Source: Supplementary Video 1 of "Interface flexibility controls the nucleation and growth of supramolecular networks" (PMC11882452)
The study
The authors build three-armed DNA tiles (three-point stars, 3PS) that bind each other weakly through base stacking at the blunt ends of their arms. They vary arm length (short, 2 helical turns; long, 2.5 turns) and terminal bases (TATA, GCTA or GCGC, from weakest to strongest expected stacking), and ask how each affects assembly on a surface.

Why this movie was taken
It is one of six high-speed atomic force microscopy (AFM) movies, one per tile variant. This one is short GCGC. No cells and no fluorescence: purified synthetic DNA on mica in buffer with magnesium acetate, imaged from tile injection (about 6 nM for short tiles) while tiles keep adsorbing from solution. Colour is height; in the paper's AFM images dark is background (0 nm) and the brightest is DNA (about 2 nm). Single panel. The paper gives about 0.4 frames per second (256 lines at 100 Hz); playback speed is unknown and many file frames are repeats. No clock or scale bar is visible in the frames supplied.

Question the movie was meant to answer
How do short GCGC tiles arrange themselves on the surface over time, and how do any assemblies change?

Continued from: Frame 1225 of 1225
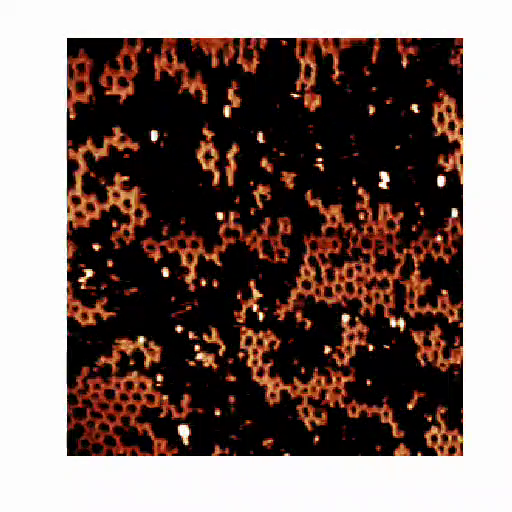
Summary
Three-armed DNA tiles adsorb to mica, held by magnesium, and join arm to arm through reversible blunt-end stacking. No clock is visible, so times are given as file frames; the movie contains at least 409 different scans, or about 17 minutes or more at the stated scan rate. At frame 1, tiles form short chains, arcs and a few closed rings on mostly bare mica. By about frame 35 rings share edges in strips and small patches, and by 271 honeycomb patches hold most of the DNA. In the part of the surface followed throughout, ring number rises from about 2 to 33 by frame 271, then more slowly to roughly 70–77 by 1000–1180, so growth slows but continues. Small assemblies repeatedly form and vanish, while larger patches exchange tiles at rims, necks and bridges and repair enlarged pores (394–544). The right-centre network reaches about twenty rings by 544, opens, and largely heals by 637. It then makes and loses several contacts with the crescent patch before a join that lasts from about 688. The seam is thin at 736–748, filled by 760 and still present at 1216, although the crescent's outer arm breaks. The step from 1216 to 1219 removes about half of the resolved rings, probably partly through a change in tip contact or scanning. Tiles bonded through three arms probably escape less often than those held by one or two, which would explain persistent cores and restless margins.

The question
Short GCGC tiles arrange mainly as honeycomb networks of shared-edge rings, nucleated from chains and single rings. These assemblies grow, fuse and become more ordered, but also lose tiles, break links and repair defects, so the stacking is strong enough for extended lattice yet remains reversible. The movie answers the question clearly for the overall arrangement (frames 1, 283, 544, 832) and partly for mechanism. It cannot separate rearrangement of existing tiles from capture out of solution, follow individual tiles, or exclude tip effects. Jumps of the field at 160–163, 475–478 and 829–832 bring new lattice into view and should not be read as growth, and frame 1225 is poor evidence for stability. Two companion movies put this in context: short TATA tiles, with the weakest expected stacking, also end as rings and honeycomb patches, while long GCGC tiles make sparser, more open networks with irregular pores. Honeycomb is therefore not unique to GCGC, and arm length appears to matter too, but coverage and timing are not matched, so the movies do not rank the two effects.

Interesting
First, lone rings and rims turn over while lattice cores persist. From one sampled view to the next, three file frames later, a lone ring is found again 43–65% of the time, but a ring with four or five neighbours 87–95% of the time. Clusters of about four rings or more differ little from larger ones, so local bonding may matter more than total size. I am confident of the pattern, less so of the cause, because a blurred ring also counts as lost. Repeating the measurement at several tip forces would test it.

Second, some pores are enlarged or irregular, and one star near frame 478 apparently had five arms. Flexible junctions may permit rings of other than six tiles, which could be strained intermediates. Confidence is low to moderate because scanning distorts pores. Higher-resolution imaging at different scan angles, with ring size and lifetime counted, would help.

Third, the width of a contact seems to decide whether it lasts. The right-centre lattice and crescent separated repeatedly while thinly linked and held once rings filled the seam, whereas the single-file bridge between the mid-field and tethered clusters (1063–1072) broke within a few views. Seam tiles may have rearranged to match the two lattices, or the patches may have met already aligned. Confidence in fusion is high, in mechanism low. Measuring lattice orientations before and after contact, with distinguishable tagged tiles, could separate these.

